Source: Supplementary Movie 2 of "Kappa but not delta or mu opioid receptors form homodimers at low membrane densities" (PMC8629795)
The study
The authors use live-cell imaging, including single-molecule imaging, to ask whether opioid receptors (delta, kappa, mu) pair up in the plasma membrane, and how this depends on receptor density.

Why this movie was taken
It is a close-up from conventional dual-colour single-molecule imaging, without pre-bleaching to thin out the molecules. A living CHO cell co-expresses the same opioid receptor in two versions: one fused to monomeric GFP (green), the other carrying a SNAP-tag labelled with the orange-red dye DY-549P1 (shown red). Which receptor is shown is not stated. Cells with low surface density (below 5 per µm²) were chosen. Total internal reflection illumination with alternating 488 and 561 nm excitation. Green and red signals that overlap appear yellow. Single merged panel; printed clock from 30 to 1440 ms, 48 frames, about 30 ms apart. Scale bar 1 µm.

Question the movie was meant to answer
How do green and red receptor spots move, and do they overlap, and if so for how long?

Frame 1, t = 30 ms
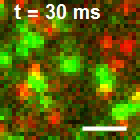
Opioid receptors are seven-helix G protein-coupled receptors that diffuse laterally in the plasma membrane, bind opioid peptides or drugs outside the cell and activate mainly Gi/o proteins inside. One receptor can in principle signal alone, so whether receptors also pair, and whether pairing simply follows from crowding, is an open question here. This CHO cell makes one opioid receptor in two versions, an mGFP fusion and a SNAP-tag fusion carrying DY-549P1, and evanescent illumination restricts the view to receptors in or just beneath the membrane against the glass. A true dimer of unlike labels should travel as one unit over many frames, whereas a chance encounter should separate quickly.

At this first moment the membrane is sparsely populated: roughly fifteen spots of both labels lie in about 10 µm², consistent with the chosen low density. Most mGFP and DY-549P1 receptors sit apart, including an isolated mGFP spot near the centre and several DY-549P1 spots with no partner. A few mGFP spots overlap a DY-549P1 signal at one edge only. Since each spot is blurred to a few hundred nanometres, far wider than a receptor, these could be neighbours or pairs. The elongated mGFP signals may contain two receptors or one moving during exposure. A single frame cannot decide; shared movement must.

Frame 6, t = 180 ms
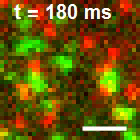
Receptor mobility in this membrane is uneven. Some receptors diffuse freely while others barely move, as expected if lipid and cytoskeletal surroundings differ from place to place. The two unpartnered DY-549P1 receptors on the upper right each travel about 0.35 to 0.45 µm in 150 ms, a pace typical of a freely diffusing membrane protein. The mGFP receptor to the left, with a DY-549P1 receptor on either side, shifts by less than 0.1 µm, and so do both neighbours. These three keep their spacing of about 0.3 µm without merging, so they look more like slow neighbours than a complex, possibly held in a confined patch.

The mGFP signal on the right is clearly elongated for most of this interval, so it probably contains two receptors. A DY-549P1 receptor overlaps its lower edge through all 150 ms, centred 0.2 to 0.3 µm away, and another closes in on its upper edge. Because all stay almost in place, this could be pairing or shared confinement. Near the lower right, overlap strengthens from about 60 to 90 ms and persists, so this is a second candidate encounter. The upper-left mGFP signal splits into two parts at 90 ms, supporting at least two receptors there. Neither candidate has yet shown the decisive sign, travelling together.

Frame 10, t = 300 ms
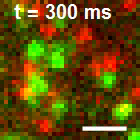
The right-hand contact ends mainly because labels disappear, which is not the same as receptors parting. The elongated mGFP signal overlaps DY-549P1 most fully at 210 to 240 ms, with three DY-549P1 receptors crowded along it. Between 240 and 300 ms the mGFP signal shrinks to a compact spot and drops by about a third or more, and between 270 and 300 ms the DY-549P1 receptor at its lower edge vanishes in one frame. The total DY-549P1 signal nearby falls by about a quarter, leaving what look like two receptors 0.3 to 0.4 µm from the mGFP centre. Loss of one mGFP and one DY-549P1 molecule fits bleaching or blinking of each. Departure of both together cannot be excluded, but no departing mixed pair is seen nearby.

The lower-right candidate remains overlapped through most of the interval, with the labels slightly offset at 240 ms and together again by 270 ms. The two barely travel, so pairing and shared confinement both remain possible.

On the left, DY-549P1 receptors now overlap the edges of the slow mGFP receptor, so my earlier remark that these three do not merge no longer holds. The central mGFP receptor drifts about 0.2 µm and stays unpartnered.

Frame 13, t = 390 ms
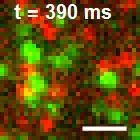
Receptors at the lower right appear to be coming apart, so this overlap also looks transient. The mGFP and DY-549P1 labels lie partly offset at 330 ms and share a dimmer spot at 360 ms. By 390 ms the mGFP receptor sits about 0.3 to 0.4 µm from the nearest DY-549P1 signal. Overlap therefore lasted roughly 270 to 300 ms. The mGFP signal loses nearly half its strength between 300 and 330 ms as its centre shifts by just over 0.1 µm, so one of two mGFP receptors there may have bleached or left, and the small shift near the end is weak evidence of joint travel. A short-lived dimer and receptors confined together would both fit, and since the DY-549P1 signal is now weak, bleaching of the original partner is not excluded.

Beside the right-hand mGFP receptor, the crowded DY-549P1 signal resolves into two receptors by 330 ms. One then moves away while the other stays at the mGFP edge.

On the left, the slow mGFP receptor still overlaps DY-549P1 at its edge, without clear travel together. Above it, two mGFP signals touch around 330 ms and separate by 360 ms, probably a passing encounter.

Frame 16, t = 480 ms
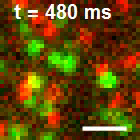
On the left, the DY-549P1 and mGFP receptors come into closer register: overlap at the mGFP edge at 390 ms deepens by 450 ms and covers much of the spot at 480 ms. A second DY-549P1 signal extends below it, so several receptors probably share this patch. The mGFP receptor barely travels, so confinement could explain the overlap as well as pairing.

On the right, one of the two DY-549P1 receptors that survived the loss at 300 ms remains beside its slow mGFP neighbour. The two come within about 0.2 µm at 450 ms and are about 0.3 µm apart at 480 ms. This is a different DY-549P1 receptor from the one that first overlapped the mGFP signal from below, so it is a new association rather than a return of the old partner. At the lower right the labels stay largely apart, supporting separation there.

The central mGFP signal resolves into two spots about 0.35 µm apart by 480 ms, indicating at least two receptors. The upper-left signal shrinks as they appear, but whether its lost part moved or bleached is unclear.

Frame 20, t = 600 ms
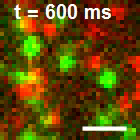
Receptors on the right now part more clearly. The DY-549P1 receptor stays at the mGFP edge through 540 ms, draws back at 570 ms and by 600 ms is about 0.45 µm away with a gap between them, while the mGFP receptor stays put. This independent movement argues against a stable dimer, though a return remains possible.

On the left, the labels overlap most fully from about 510 to 570 ms and shift together by only about 0.1 µm, too little to prove joint travel. At 600 ms the mGFP signal extends leftward, away from the overlap, so these receptors may be starting to separate. More DY-549P1 signal gathers beside them, consistent with several receptors sharing a confined patch.

Below that patch, an mGFP and a DY-549P1 receptor begin a new partial overlap at about 510 ms and remain adjoining at 600 ms. The two central mGFP signals become one compact spot by 570 ms; convergence, or bleaching or departure of one, could explain it.

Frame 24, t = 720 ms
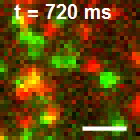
The mGFP receptors come together and part much as the mixed pairs do, which suggests that brief proximity is common here whichever label the receptors carry. The central mGFP signal stays compact to 630 ms, widens at 660 ms and shows two lobes about 0.3 µm apart at 690 and 720 ms. This favours two receptors that had converged over my alternative of bleaching, although a newcomer could also explain it. The upper-left mGFP signal lengthens and by 720 ms spreads into brighter and dimmer parts, probably receptors separating.

In the lower-left encounter, the labels move from adjoining to nearly full overlap by 630 ms and stay overlapped through 720 ms without clear joint travel. In the crowded patch above, the separation I suspected at 600 ms does not continue: overlap persists and broadens by 720 ms, fitting several receptors confined together. The right-hand pair remains about 0.45 µm apart, so that dissociation has now held for about 120 ms.

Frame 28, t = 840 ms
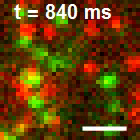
The lower-left encounter now loosens. Its mGFP and DY-549P1 receptors overlap again at 780 ms, then lie side by side at 810 and 840 ms, about 0.2 µm apart. Close overlap thus lasted roughly 150 ms, from 630 to 780 ms, with little joint travel, which fits brief contact better than a stable dimer. On the right, the gap widens slightly to about 0.5 µm, so that dissociation has held for some 240 ms.

The upper-left mGFP receptors, compact at 780 ms, resolve into two spots by 810 ms and are nearly 0.5 µm apart at 840 ms, so this separation is now clear. The central mGFP signal dims sharply from 780 ms and nearly vanishes at 810 ms before a weak signal returns. Blinking, rapid motion or bleaching of one receptor are possible, so lost signal there is not proof of departure.

Another mGFP receptor becomes distinct below the crowded patch from 780 ms, while mGFP and DY-549P1 still overlap at its top.

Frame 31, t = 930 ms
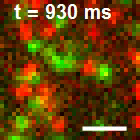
On the right, the mGFP receptor moves back toward the DY-549P1 receptor it left. After staying nearly in place to 870 ms, it shifts about 0.2 µm, mostly between 900 and 930 ms, narrowing their separation from about 0.5 to 0.35 µm without clear overlap. The DY-549P1 receptor moves much less, so they do not move as a unit, as expected of neighbours able to meet again in a shared region. The mGFP signal also dims by about a quarter as it shifts, so loss of a second receptor sharing the spot, rather than one receptor starting to move, is possible.

In the crowded left patch, the upper labels overlap most fully at 870 ms, then sit offset by roughly 0.2 µm, with weaker mGFP signal at 930 ms. This long overlap may now be loosening, though bleaching could contribute. Below, another mGFP receptor begins to overlap a DY-549P1 receptor.

In the lower-left encounter, the mGFP signal is lost by 900 ms while DY-549P1 remains; departure, blinking and bleaching all fit. The central mGFP signal brightens again at 870 and 930 ms, so its earlier dimming was not complete, permanent bleaching unless newcomers replaced it.

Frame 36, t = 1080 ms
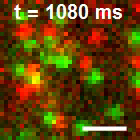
Receptors in the left patch re-associate rather than simply parting. By 990 ms its mGFP signal resolves into two receptors, about 0.4 µm apart by 1020 ms; one lies beside the DY-549P1 signal while the other overlaps it strongly at 1020 and 1080 ms, less at 1050 ms. The loosening I suggested at 930 ms therefore did not last, and part of the offset probably came from the second mGFP receptor. With little joint travel, repeated contacts in a confined patch remain as plausible as a dimer.

On the right, the neighbours touch at their edges at 960 ms, separate to about 0.5 µm by 1050 ms and approach to 0.4 µm at 1080 ms, so renewed proximity did not lead to stable pairing. The mGFP signal there averages little more than half its strength before 900 ms, consistent with loss of a second mGFP receptor.

At the lower-left encounter, the DY-549P1 receptor has remained in view while mGFP returns about 0.35 µm away at 960 ms and again overlaps its edge by 1020 ms, with centres about 0.2 µm apart through 1080 ms. The same DY-549P1 receptor is thus met a second time, by the same mGFP receptor after blinking or by another. An unpartnered mGFP receptor at the lower right becomes distinct by 990 ms and drifts about 0.2 µm; faint mGFP signal lay close by until 900 ms, so recovery from blinking is likelier than arrival.

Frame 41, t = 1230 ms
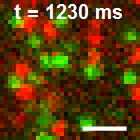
Receptors in the left patch pass from crowded overlap to separate neighbours, which strengthens the case for repeated contact within a confined area. At 1110 ms the two mGFP receptors lie close together over DY-549P1 signal, and overlap is still broad at 1140 ms. It then breaks up, and by 1200 to 1230 ms two mGFP signals and two DY-549P1 signals alternate around the patch, most neighbours about 0.3 µm apart. The strong overlap I noted at 1080 ms thus ended within about 100 ms, although the right-hand mGFP signal has also weakened.

The right-hand neighbours touch at their edges at 1140 ms, part to nearly 0.5 µm at 1200 ms and close to 0.35 µm at 1230 ms, again without moving as a unit. At the lower-left encounter, the mGFP and DY-549P1 receptors draw apart to 0.3 µm at 1110 ms and 0.35 µm at 1140 ms while both are still visible, so this second contact ended by separation. The mGFP signal fades at 1170 ms and reappears in nearly the same place at 1200 ms, which looks like blinking, and it stays at least 0.3 µm from DY-549P1 through 1230 ms. The unpartnered lower-right mGFP receptor fades by 1170 ms, through bleaching, blinking or departure.

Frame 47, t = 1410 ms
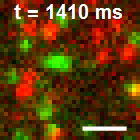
Contacts continue to form and dissolve, with no mixed pair clearly travelling together. The neighbours right of centre meet again: the DY-549P1 receptor overlaps the edge of the mGFP spot at 1290 ms, more strongly at 1320 ms, and is beside it at 1350 ms. By 1380 ms they are apart, so close contact lasted roughly 30 to 60 ms. The mGFP signal then fades, perhaps by bleaching or blinking, but separation began while it was still visible.

At the far right, an mGFP and a DY-549P1 receptor about 0.4 µm apart at 1230 ms converge by 1320 ms and overlap strongly from 1350 to 1410 ms. This could be a short-lived dimer, but the overlap is too recent to judge.

Near the bottom, overlap returns and is strong by 1410 ms, possibly with another mGFP receptor. In the left patch, two DY-549P1 receptors draw together while mGFP flickers, again fitting shared confinement. The central mGFP signal widens, then becomes compact by 1380 ms, consistent with renewed convergence.

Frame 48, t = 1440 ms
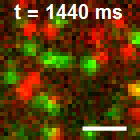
The mGFP receptor right of centre is visible again, about 0.3 µm from its DY-549P1 neighbour. Blinking therefore explains its recent fade better than bleaching, unless a newcomer has arrived, and the two labels remain apart. The central mGFP signal, compact at 1410 ms, is now dimmer and stretched into two lobes about 0.3 µm apart, so its receptors are probably parting again. Below the left patch, mGFP signal spreads toward a weak DY-549P1 signal and overlaps its edge, perhaps starting another contact.

The far-right overlap has lasted at least 90 ms with little travel, and the bottom overlap persists slightly offset; the movie ends before either resolves.

Over the 1.4 s, mixed contacts mostly lasted tens to a few hundred milliseconds, and none clearly travelled as a unit. Some ended with both receptors still visible, while the first contact on the right ended with loss of label, which says nothing about unbinding. That favours transient encounters, often among receptors that barely move, over pairs that last and travel. Short-lived dimers remain possible, since spots blurred this widely cannot distinguish binding from close proximity.

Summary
Opioid receptors diffuse sideways in the plasma membrane, so they repeatedly meet. A stable dimer should travel as one unit, whereas chance neighbours should part. In this CHO cell, some DY-549P1 receptors moved freely early on, covering about 0.4 µm in 150 ms, while others barely moved. The first overlap on the right ended at about 300 ms when one DY-549P1 signal vanished and the mGFP signal fell by about a third, so bleaching or blinking is likelier than unbinding. A different DY-549P1 receptor then stayed beside that mGFP receptor until 540 ms, was clearly separate by 600 ms, and touched it again briefly near 1140 and 1290 to 1320 ms. The lower-right overlap lasted about 300 ms. At the lower left, close overlap lasted about 150 ms, and the same DY-549P1 receptor was met again around 1020 to 1080 ms. In the crowded left patch, overlap came and went before breaking up by 1200 to 1230 ms. The mGFP receptors met and parted from each other too. Overlaps at the far right and bottom were unresolved at 1440 ms.

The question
The movie answers this partly. Receptors of both labels moved unevenly, overlaps mostly lasted tens to a few hundred milliseconds, and no mixed pair clearly travelled together. The best evidence for contact without stable binding is the second right-hand pair, 0.2 µm apart at 450 ms, 0.5 µm at 840 ms and 0.2 µm at 1140 ms, with both receptors visible. With about seven receptors of each label detected per frame, mGFP and DY-549P1 spots lay within 0.2 µm of each other about 0.7 times per frame, and comparing one label with the other at unrelated times gave the same number. Overlap here is thus no more than chance, but the field is too small to exclude a few dimers. In other CHO cells, 4 to 5% of mu receptors were paired at similar density, for about 1.8 s (PMC7125027), which would be less than one pair in this view. Short-lived dimers, same-label dimers and pairs with an unseen partner remain possible.

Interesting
The right-hand mGFP receptor stayed almost still until about 900 ms, then moved roughly 0.5 µm by 1440 ms. It may have escaped confinement. But its signal also fell by about a third as it began to move, so an immobile receptor sharing the spot may have bleached, leaving a mobile one. My confidence in escape is low. Longer tracks with a photostable dye, analysed for mobility states with and without actin disruption, would test this.

Several signals were immobile. A DY-549P1 signal near the top and another in the left patch each kept within about 0.1 µm of their positions whenever resolved throughout the movie, and an mGFP receptor sat about 0.35 µm from the first, dimming at times. In the whole-cell movie, of which this is a close-up, stationary DY-549P1 spots also lie on the glass outside the cell, at about 0.2 per µm². Some immobile DY-549P1 here may therefore be stuck dye, which would make shared confinement look commoner than it is. The immobile mGFP receptors need another cause, such as cytoskeletal trapping; in other work about 22% of mu receptors were virtually immobile (PMC7125027). Imaging clathrin and untransfected, dye-treated cells would help.

Two central mGFP signals met and parted repeatedly, and their common centre moved about 0.2 µm between 720 and 1440 ms. This might reflect a shared, drifting domain, but dimming makes identity uncertain and my confidence is low. Correlated-motion analysis against simulated independent receptors would test it.

